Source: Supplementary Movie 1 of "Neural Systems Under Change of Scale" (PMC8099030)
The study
The authors develop a modelling framework (dynamic causal modelling) for systems that change in size or are viewed at different resolutions, and apply it to simulated planetary orbits and to wide-field calcium imaging of mouse cortex in task and spontaneous states.

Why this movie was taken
It illustrates the imaging data and the coarse graining. It is one trial from the first mouse, awake, head-fixed and without a task (spontaneous activity). The dorsal cortex of the left hemisphere is imaged through the intact skull; layer 2/3 excitatory neurons express the calcium sensor GCaMP6f. Each pixel reports bulk population activity, not single cells. Colour is the z-scored fluorescence change (DF/F), in standard deviations from the mean; no colour bar is shown, but red is presumably high and blue low. Six panels show the same data, from full resolution (top left, pixels nominally about 40 µm) to the coarsest (bottom right); each coarse-graining step averages 2 × 2 neighbouring regions. Imaging was at 20 frames per second; trials last 10 s. No clock or scale bar.

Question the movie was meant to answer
How does cortical calcium activity vary over space and time during a spontaneous trial, and how does it look at different levels of coarse graining?

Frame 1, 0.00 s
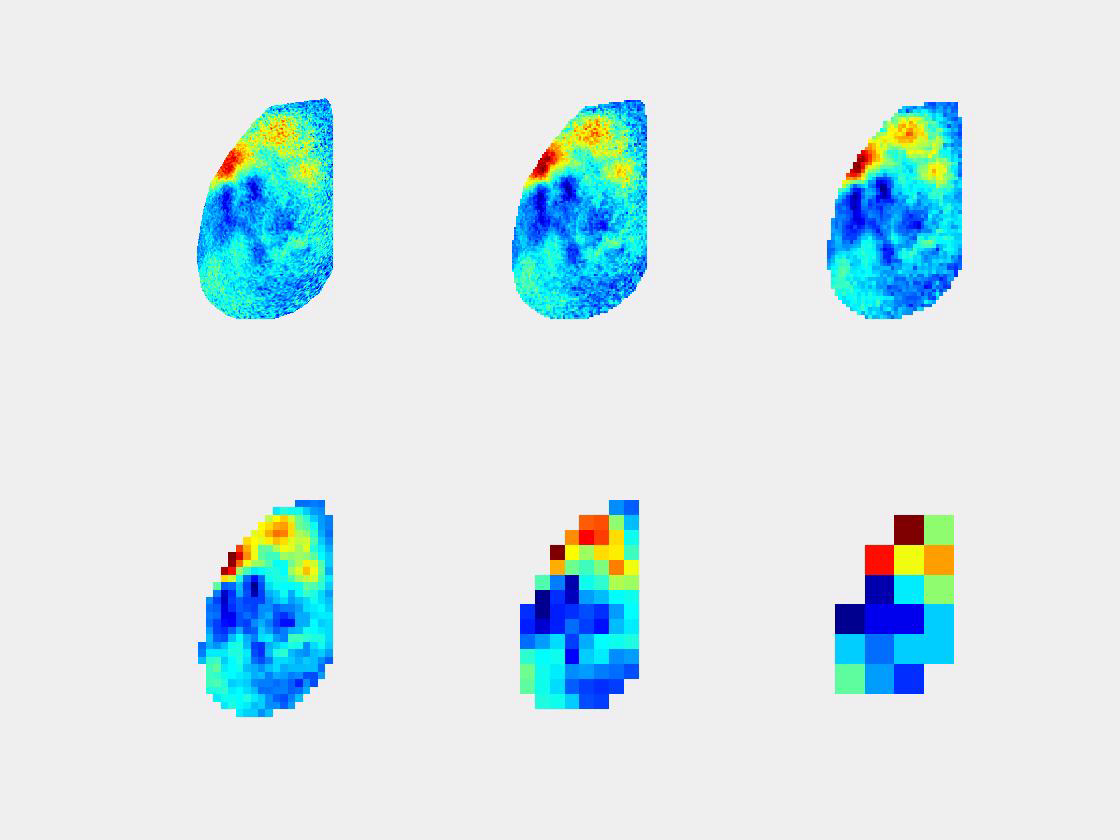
The dorsal cortex of this awake mouse is a sheet of motor, somatosensory, retrosplenial and visual areas linked by long-range excitatory axons, thalamic loops and local inhibition. When layer 2/3 excitatory neurons fire, calcium enters through voltage-gated channels and GCaMP6f brightens, so each pixel sums the spiking of many cells and their neuropil, smoothed over roughly a hundred milliseconds or more. With no task imposed, activity should follow internal dynamics, arousal and self-generated movement such as whisking or licking. The trial probes how these patterns evolve and which survive 2 × 2 averaging.

At this moment the hemisphere is split front to back, assuming the usual orientation with the nose up and the midline along the straight edge. Frontal, probably motor, cortex is the most active part, with the strongest focus at the anterolateral margin, perhaps orofacial sensorimotor cortex, and weaker foci further forward and near the midline. Central-lateral territory, probably somatosensory, is lowest in patches, and posterior cortex is intermediate to low. Orofacial movement could explain this, but behaviour is not shown. Each panel stretches its colours over its own range, so the maps rank regions against each other and cannot show whether any lies above or below its own mean. The frontal-high, central-low contrast persists in the coarsest panel while the separate foci merge, so it spans millimetres. That panel also leaves out incomplete blocks along the edge and covers only about 69% of the cortex.

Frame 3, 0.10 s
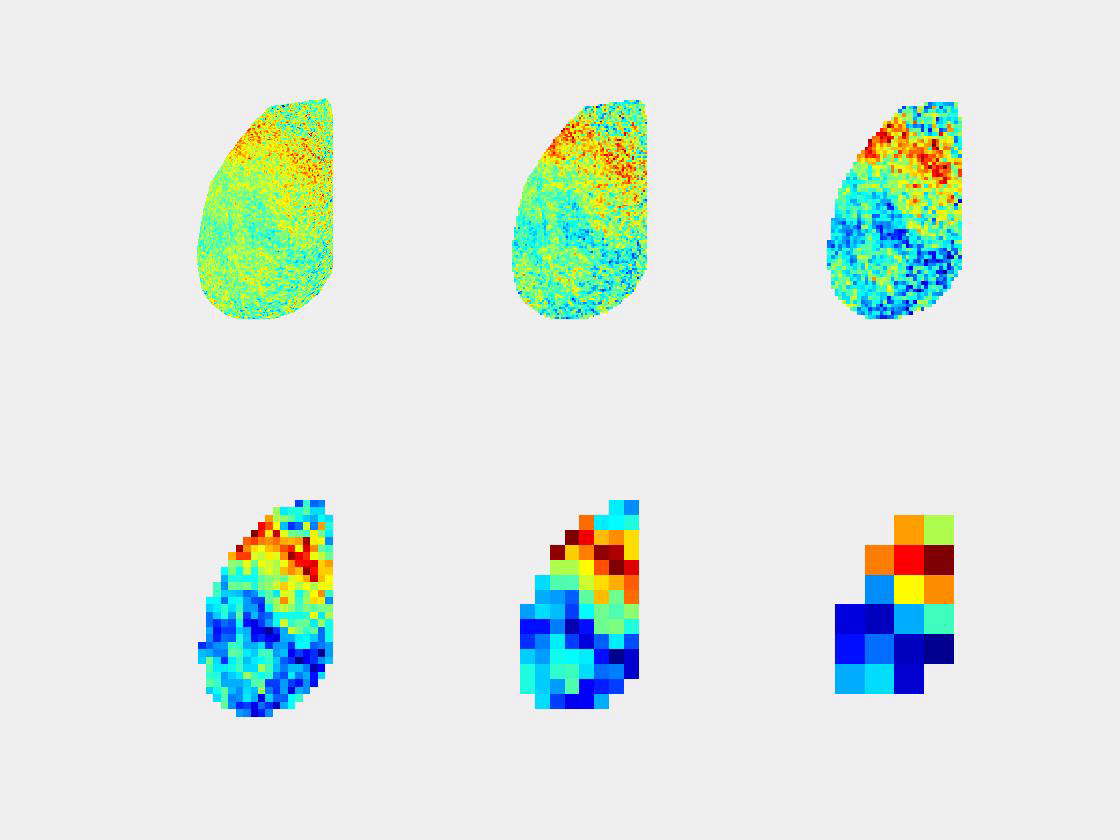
The frontal-to-posterior contrast survives this interval, but activity is redistributed within it. Medial frontal cortex, probably secondary motor, is now among the most active regions, joined by a band reaching the anterolateral margin, while posterior and posteromedial cortex, probably visual and retrosplenial, sit lowest. Recurrent excitation between motor areas could sustain such a frontal bias, perhaps with movement or arousal.

The anterolateral focus faded within 50 ms and partly returned by 0.10 s, slightly further forward, as central cortex rose and fell. GCaMP6f typically takes longer than 50 ms to decay, so this reversal need not be a travelling wave; noise or filtering could contribute, and the sharply patterned first frame may be atypical.

Regional contrast has collapsed, from about 14 times the pixel noise in the first frame to about 4 times here, and colour is rescaled in every frame, so noise now nearly hides the pattern at full resolution. Averaging recovers it: independent noise cancels while activity shared by neighbouring populations remains. If each trial was divided by a few baseline frames, as in a similar preparation [PMC7142160], frames near that baseline would also look flat, so the quiet need not be wholly neural.

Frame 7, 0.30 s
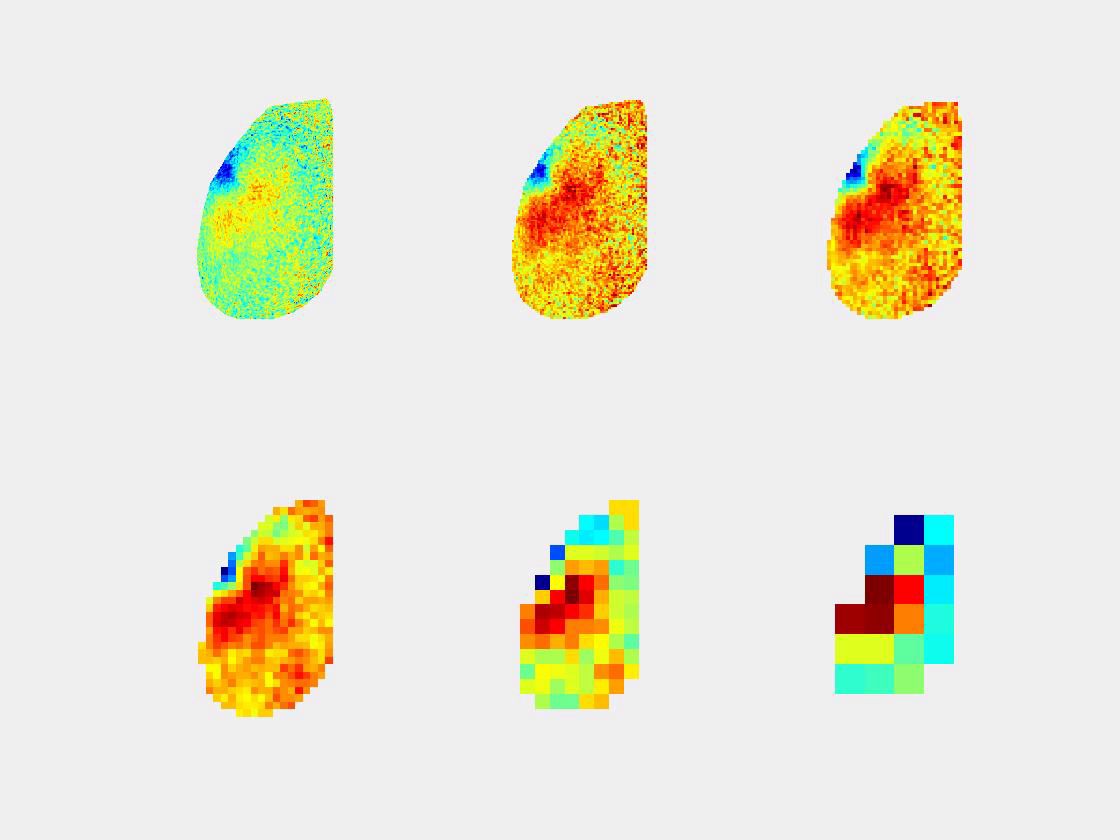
Activity has shifted from frontal cortex to a band across lateral and central cortex, probably somatosensory. The anterolateral frontal signal fades first and the medial frontal focus last, by about 0.25 s. Meanwhile a small lateral focus appears around 0.20 s, strengthens, and extends anteromedially by 0.30 s. This steady build-up over three frames makes it more credible as a neural event than the earlier flicker. Thalamic input from whisker, face or limb movement, or recurrent excitation between neighbouring columns, could drive it. A travelling wave and staggered recruitment of adjacent body maps would look alike here.

Just in front of the band, a sharply bounded patch at the anterolateral margin drops and stays low to 0.30 s. Local inhibition or loss of earlier drive might explain it, but so could a haemodynamic or motion artefact at the edge. Its extreme low stretches the colour scale, so the apparent warming elsewhere need not be widespread activation; the band itself is weak, only a few times the pixel noise. The low survives averaging into 16 × 16 blocks. The coarsest panel keeps the band but leaves out the patch, because its marginal blocks are incomplete.

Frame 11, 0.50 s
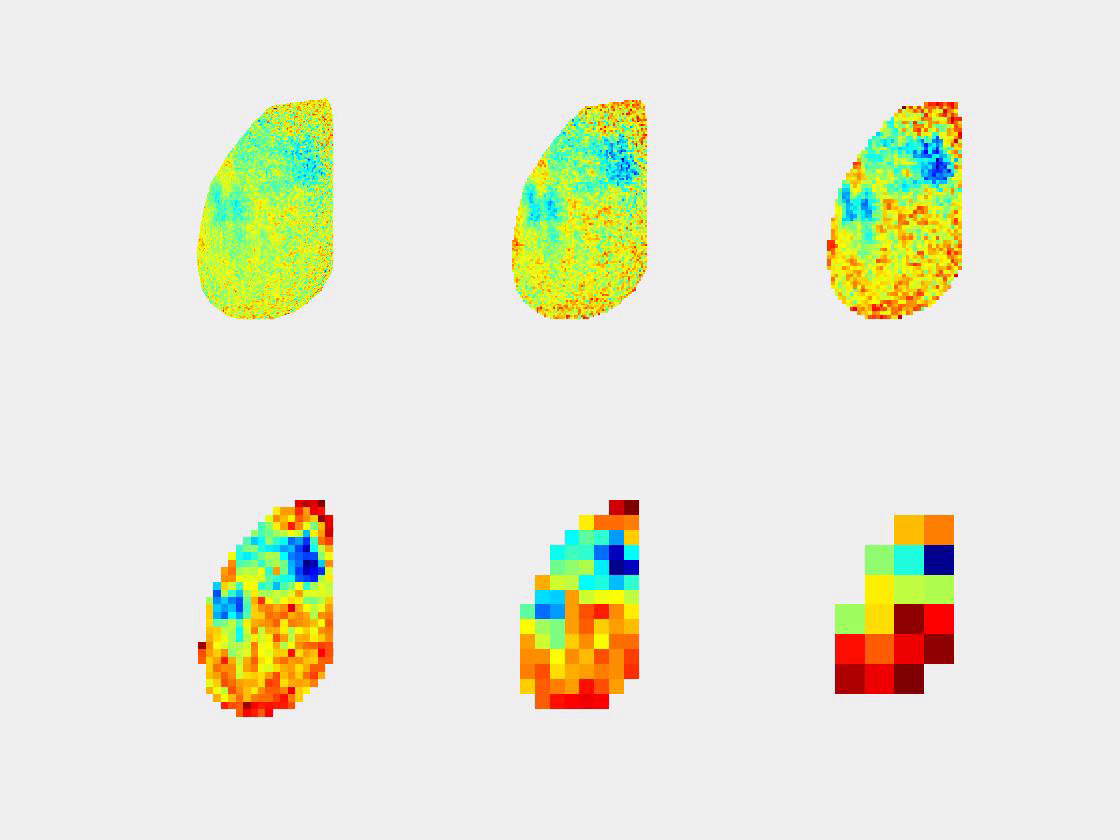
The lateral-central sensory event has ended, and parts of its territory, probably somatosensory, are now among the lowest in the hemisphere. The band contracts laterally by 0.35 s and by 0.40 s leaves only a compact anterolateral focus, which then weakens. That focus lies just behind the marginal patch, whose low has itself almost gone by 0.40 s.

Frontal cortex becomes broadly low around 0.40 s, then partly recovers, leaving a medial frontal trough near the earlier motor focus. Two narrow lateral troughs appear where the band was. Recently active regions thus seem to undershoot, perhaps through feedback inhibition, adaptation or withdrawal of thalamic drive. Temporal filtering or blood absorbing the fluorescence could produce similar dips, and the dips are only about twice the pixel noise.

Posterior cortex, probably visual and retrosplenial, is now relatively high, reversing the early front-to-back contrast. Because this shows best after averaging and the scale is renormalised in each frame, it could reflect frontal suppression more than posterior firing.

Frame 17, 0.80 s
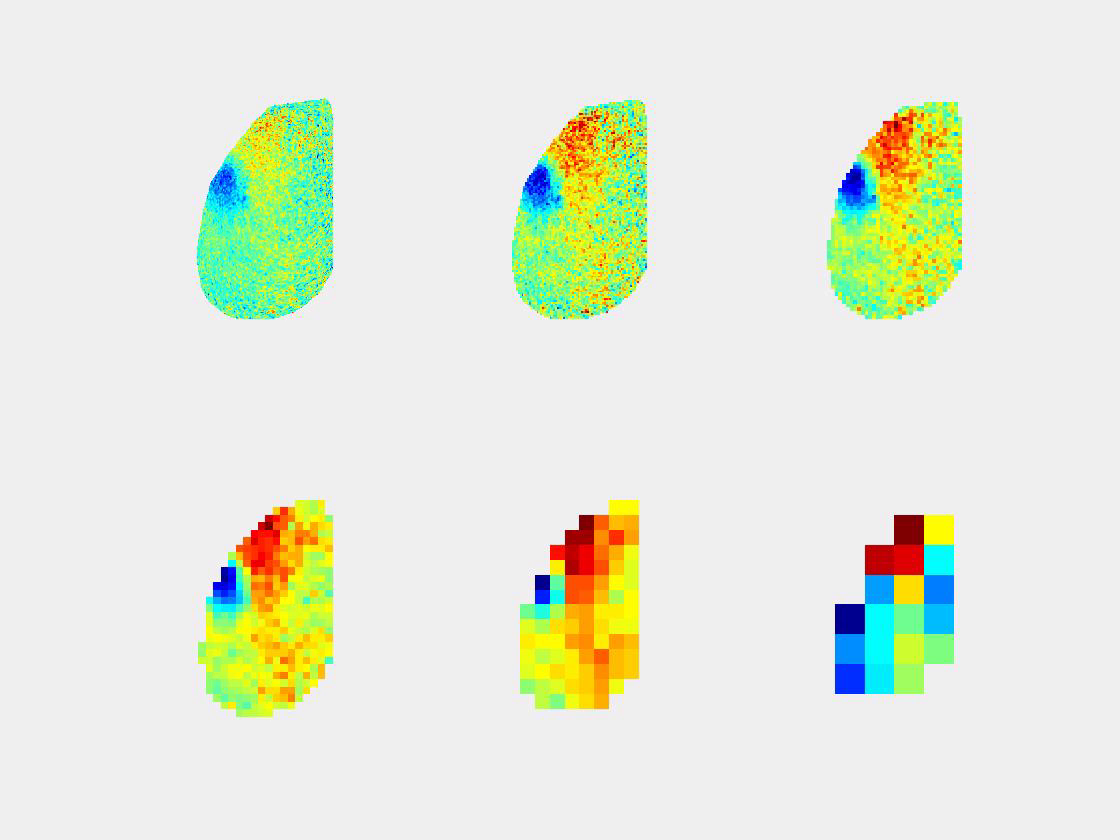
Frontal cortex passes from suppression to renewed activity as the strongest low moves to the anterolateral margin, restoring a frontal bias. The low leaves medial frontal cortex for its anterior part by 0.55 s, extends back along the margin at 0.70 s, and is confined by 0.75 s to a patch probably in orofacial sensorimotor cortex. Lateral frontal cortex, probably motor, then becomes the most active region. Recovery from inhibition or renewed thalamic and recurrent drive could explain this; the shifting low may be a wave or staggered suppression of connected areas. Its ordered shift argues against a purely fixed edge artefact, though not against motion or blood signals. The anterolateral margin itself was the most active site at the start, so this is not the same frontal state returning.

Meanwhile, probable somatosensory cortex briefly reactivates: two small lateral foci at 0.60 s broaden into central cortex, then fade by 0.70 s. So its earlier undershoot was short-lived.

The marginal patch dominates every map down to 16 × 16 blocks. The coarsest leaves out most of it, so there frontal activity stands above a milder lateral low.

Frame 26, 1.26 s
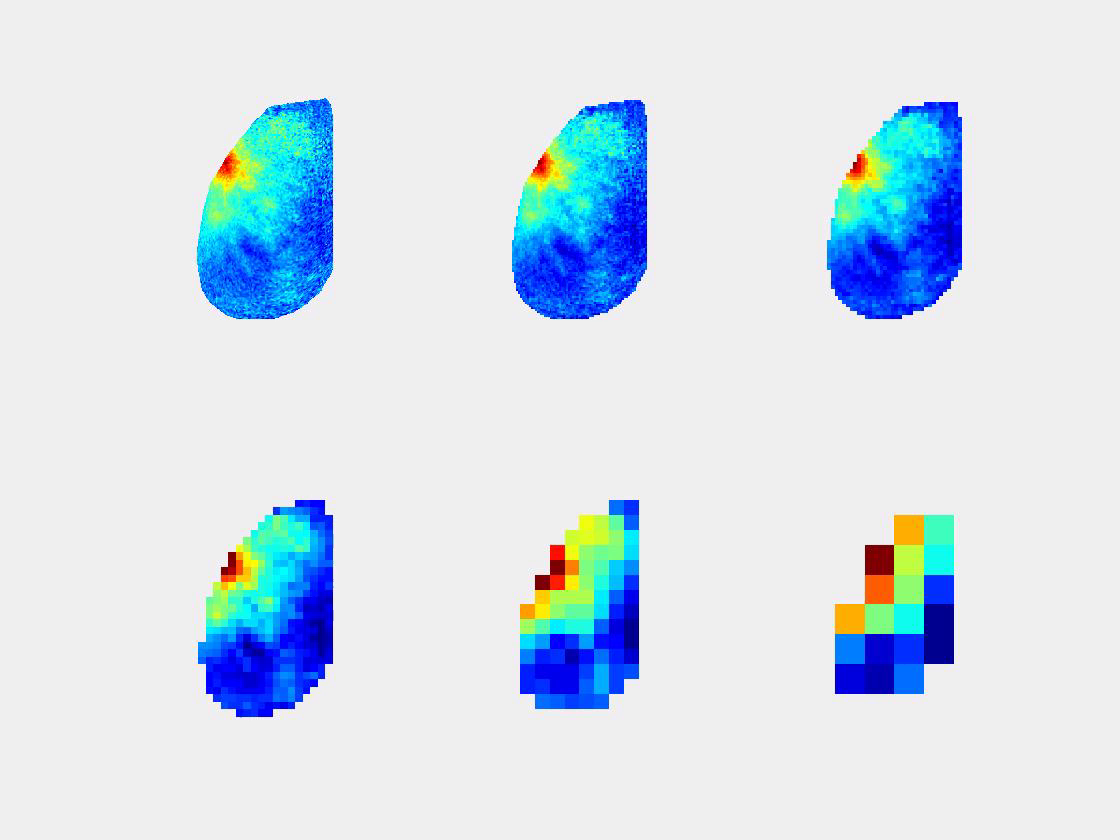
The anterolateral patch, probably orofacial sensorimotor cortex, reverses from the deepest low to a strong, sustained high. It is active by 0.90 s beside a separate frontal focus, extends back along the lateral margin by 1.01 s, then recruits adjacent frontal and central cortex by 1.11 s. Activity then concentrates at the front of this strip, leaving a weaker lateral focus behind, perhaps in another part of the somatosensory body map.

Pixel noise becomes inconspicuous even at full resolution, so regional contrast has probably grown well beyond it. Orofacial movement with sensory feedback, or rebound from inhibition amplified by recurrent excitation, could drive this. Motion could flip the signal at an edge, but persistence and spread into neighbouring cortex favour a neural event.

Medial and posterior cortex, probably retrosplenial and visual, sit relatively low, though rescaling may exaggerate this. The coarsest panel keeps the anterolateral-to-posteromedial gradient but blurs the two lateral foci together.

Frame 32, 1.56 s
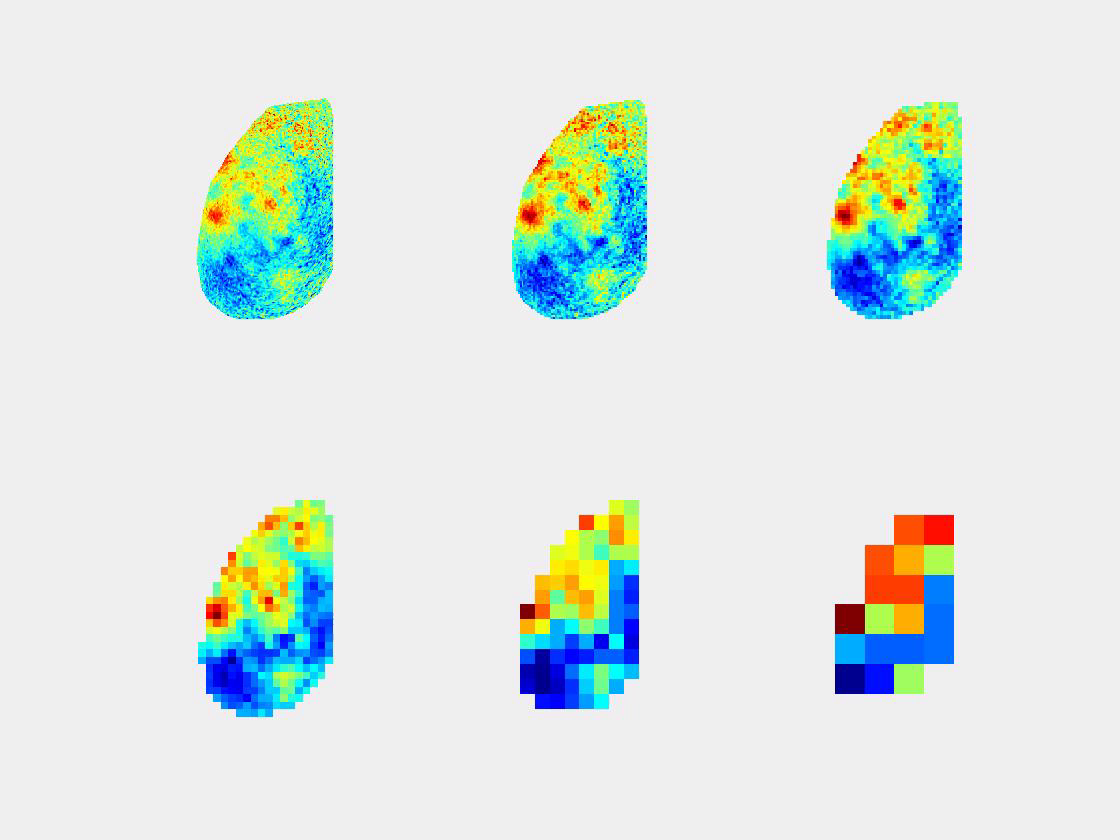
The strong anterolateral event is subsiding, and activity is now spread over several sensorimotor sites. The anterolateral focus, probably orofacial cortex, dominates until about 1.41 s, then weakens. By 1.51 s the lateral focus behind it is strongest, paired with a smaller central one, perhaps other face or limb parts of the somatosensory map. These two sharpen in place with a less active gap between them, which suggests shared thalamic or corticocortical drive more than one front sweeping across. Pixel noise returns from 1.46 s, so regional contrast has probably fallen; the lateral focus may partly stand out because it decays more slowly.

Frontal cortex dips relative to these foci, then rises at its anterior and medial parts by 1.56 s, possibly motor areas re-engaging, though one frame is weak evidence. A posteromedial patch, probably visual, emerges while posterolateral cortex stays lowest. The coarsest panel still separates the lateral and central sites but loses their compact shape.

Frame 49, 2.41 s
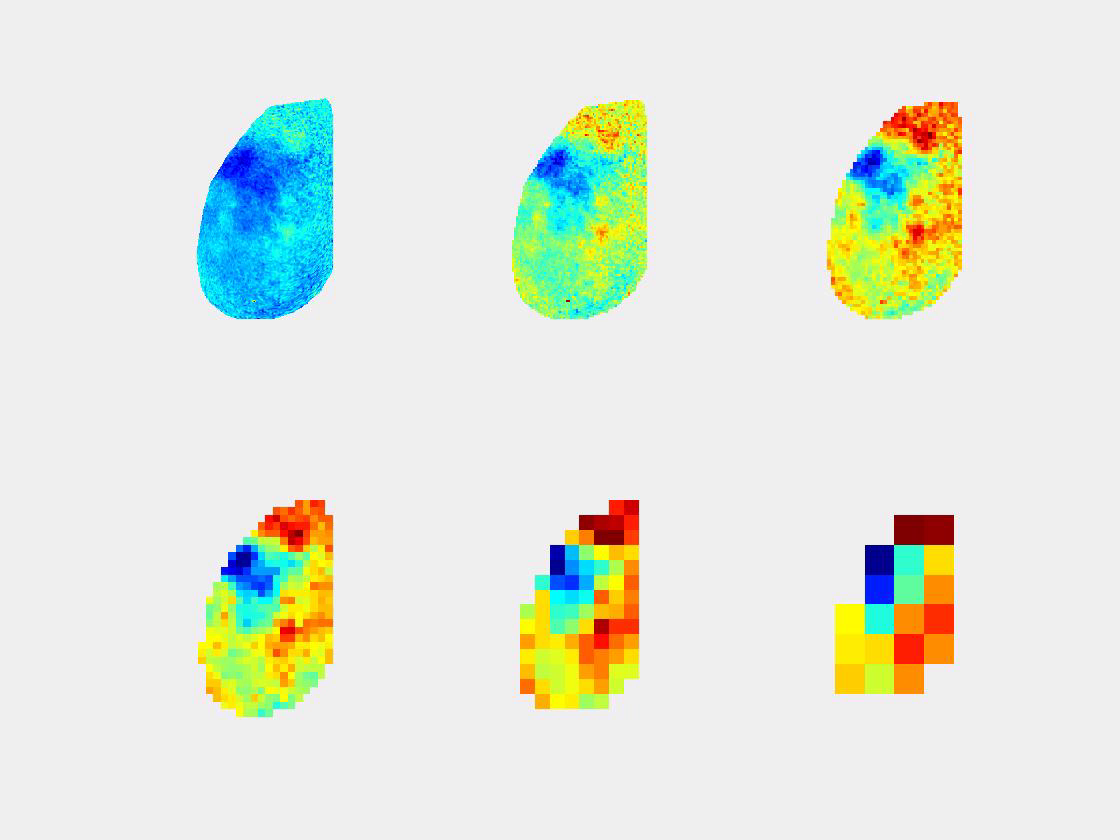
Activity leaves frontal cortex, settles in somatosensory territory, and is then interrupted by an abrupt double reversal before a deep anterolateral low takes hold. Frontal cortex leads weakly at 1.71 s, and a faint curved band crosses posterior cortex at 1.76 s. By 1.86 s patchy central-lateral cortex, probably somatosensory, dominates, and activity then contracts to an elongated lateral focus that lasts from 1.96 to 2.11 s. Such persistence suggests sustained thalamic or recurrent drive, perhaps from whisker or face movement. The frontal margin in front of it is already low.

At 2.16 s regional contrast nearly vanishes; at 2.21 s the frontal margin is high and lateral-central cortex lowest; at 2.26 s this flips, with the margin low, a small lateral focus back and posterior cortex high. GCaMP6f normally decays too slowly for firing alone to invert the map twice in 0.1 s, so motion or signal processing probably contributes.

The anterolateral low then stays deepest through 2.41 s, while central-medial and frontal foci stand out. It follows strong activity there about a second earlier, which fits feedback inhibition, adaptation or delayed blood signal.

The apparent hemisphere-wide drop at full resolution at 2.41 s is misleading: one tiny bright spot in posterior cortex stretches that panel's scale. Averaging dilutes it and reveals the shared frontal-high, anterolateral-low pattern.

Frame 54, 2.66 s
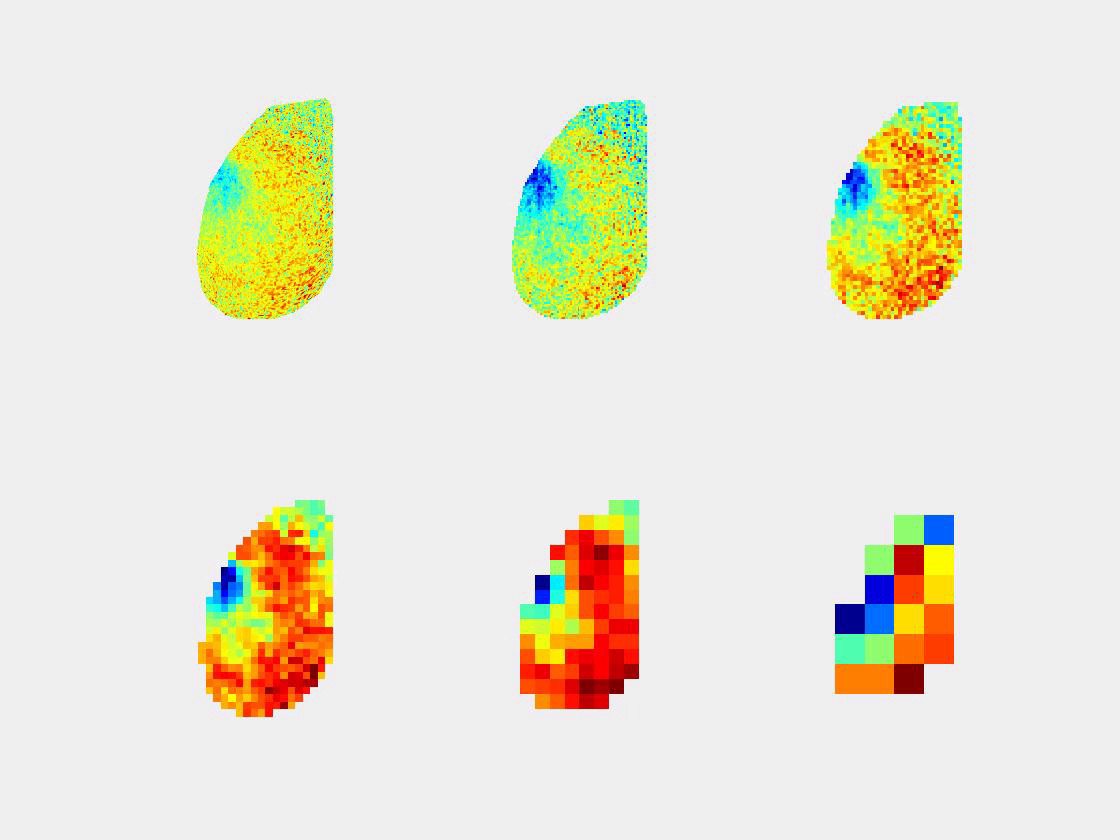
Two separate sites, probably in frontal motor cortex and orofacial or whisker somatosensory cortex, become active together around a shared low, then the map abruptly reverses. The frontal activity narrows to a compact medial focus by 2.46 s. A lateral focus ignites just behind the low at 2.51 s, peaks relative to its surroundings near 2.56 s and persists at 2.61 s. Meanwhile the low extends medially, separating the two foci. Reciprocal motor-sensory axons or common thalamic drive could link the foci, with inhibition between them, perhaps around a face or whisker movement.

By 2.66 s the lateral focus has become the deepest low, anterior frontal cortex has dropped, and the former trough is relatively high. GCaMP6f normally decays too slowly for firing alone to explain so near-complete an inversion in 50 ms; motion, filtering or signal correction is likelier. Returning pixel noise suggests weak regional contrast, so the broad posteromedial high need not mean widespread activation. Averaging preserves the reversal, so it is spatially shared, though not necessarily neural.

